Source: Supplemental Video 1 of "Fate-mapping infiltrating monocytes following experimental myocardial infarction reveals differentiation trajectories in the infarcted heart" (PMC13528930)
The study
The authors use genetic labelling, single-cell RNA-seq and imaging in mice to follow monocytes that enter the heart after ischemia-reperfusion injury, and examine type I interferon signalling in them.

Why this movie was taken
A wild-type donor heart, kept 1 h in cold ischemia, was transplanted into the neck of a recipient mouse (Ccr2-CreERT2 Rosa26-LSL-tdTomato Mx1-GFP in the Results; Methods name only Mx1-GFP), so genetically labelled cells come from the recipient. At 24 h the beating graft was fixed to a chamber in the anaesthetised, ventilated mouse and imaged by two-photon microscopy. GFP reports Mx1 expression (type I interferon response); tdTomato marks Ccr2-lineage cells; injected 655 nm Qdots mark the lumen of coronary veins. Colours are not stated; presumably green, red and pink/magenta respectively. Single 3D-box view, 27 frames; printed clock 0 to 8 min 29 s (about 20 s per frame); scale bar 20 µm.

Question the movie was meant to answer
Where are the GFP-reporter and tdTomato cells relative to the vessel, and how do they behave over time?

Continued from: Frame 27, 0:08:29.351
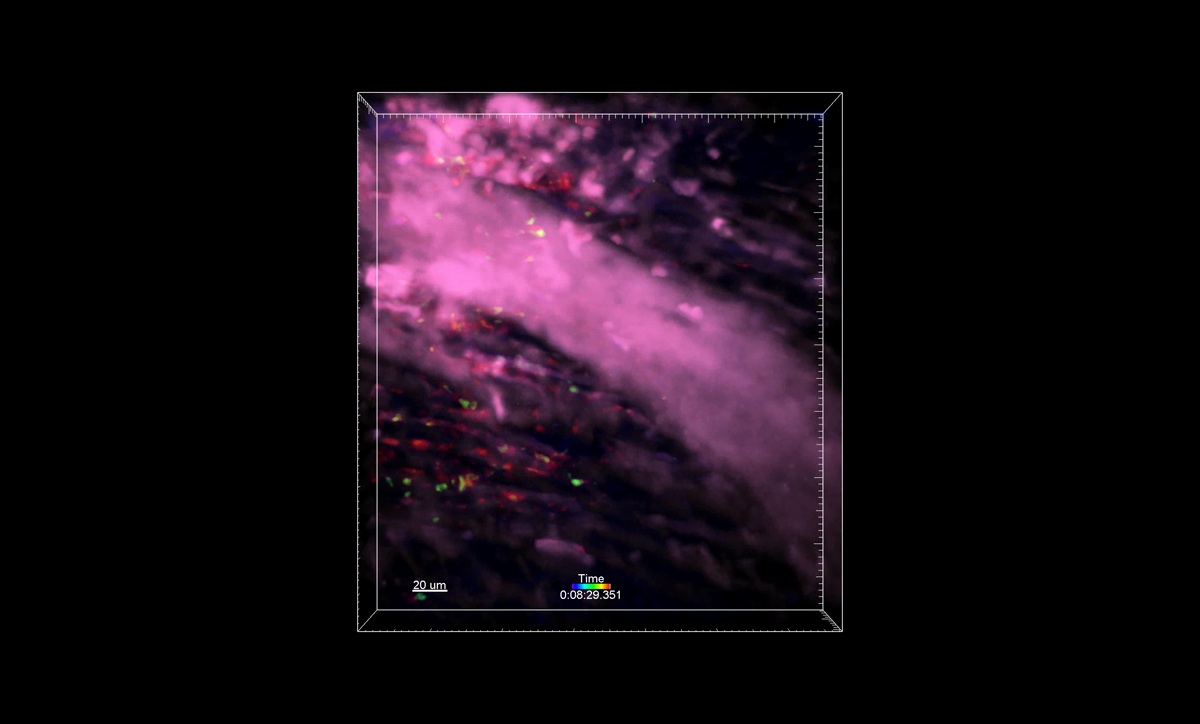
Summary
A day after reperfusion, the graft's coronary vein probably serves as an entry route for recipient leukocytes: monocytes bind activated endothelium, cross the wall and settle between muscle fibres. At 0:00 Ccr2-lineage tdTomato cells already occupy both flanks of the Qdot-filled vein, most densely on one side, and a minority carry Mx1-GFP. Two double-positive cells overlie the vein at 0:00, and a third, faintly marked by tdTomato from the start, is clear by 0:20. All three hold within about 2 µm over most of the movie, far less than patrolling monocytes would cover, though the first two are faint by 8:29. The third changes outline around 3:55 without losing its place. Another GFP spot, glimpsed at 0:20, 1:38 and 3:35, is followed from 4:53. From 5:13 to 7:30 its signal appears to shift about 12 µm toward the third cell, thinning to a streak on the way, and a compact cell then stands about 9 µm from the third to 8:29. Weak GFP had already marked that place at 4:53, with tdTomato beside it from 5:33. In the muscle, the brightest GFP cells stay put while others vary in outline or brightness. tdTomato in the dense cluster falls to about a quarter between 0:39 and 8:29, far more than GFP, and some double-positive cells dim in tdTomato without moving. Bleaching and depth shifts in the beating heart explain such changes better than cell loss or interferon induction.

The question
The movie answers partly. For position, Mx1-GFP and tdTomato cells lie outside the vein on both flanks in nearly every frame, and a few double-positive cells overlie it from 0:00 to 8:29. For behaviour, the followed cells are mostly sessile, as the frames from 1:38 to 6:51 show best, with shape changes and no rolling. One GFP signal over the vein may creep at about 5 to 6 µm per minute from 5:13 to 7:30, slower than reported patrolling (PMC5742122), but a slanted cell seen at changing depth would look alike. The late cell near the wall (7:30–8:29) need not be newly arrested. The single projected view cannot separate cells inside the lumen or on its wall from cells above or below it. No wall crossing is visible, and the movie cannot show where Mx1 was switched on.

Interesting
1. Some Mx1-GFP cells lack obvious tdTomato, including the brightest cell in the muscle, which stays within about 2 µm throughout. They could be neutrophils, other recipient leukocytes, or monocytes that escaped Cre labelling. I am fairly sure of the signal, not the identity. Staining or sorting GFP-only cells for Ly6G, Ly6C and CD64 would test this.

2. One GFP signal over the vein thins, shifts about 12 µm and ends about 9 µm from an arrested cell, while that cell and a nearby tdTomato spot stay still. A Ccr2-lineage monocyte may have crept along the endothelium and stopped, or two cells may have come in and out of focus. Confidence is low. Optical sections with labelled endothelium would separate these, and blocking LFA-1 or VLA-4 would test adhesion.

3. Qdot-bright bodies near the vein change shape: a crescent clear by 6:32 becomes lobed, and rounded bodies grow more numerous on one flank, where Qdot signal rises by about half from 0:39 to 8:29 against a tenth in the vein. They may be phagocytes that took up Qdots, plasma in leaky or irregular vessels, or vessels entering the imaged depth. Confidence is low to moderate. Labelled macrophages with a second plasma tracer would distinguish these.

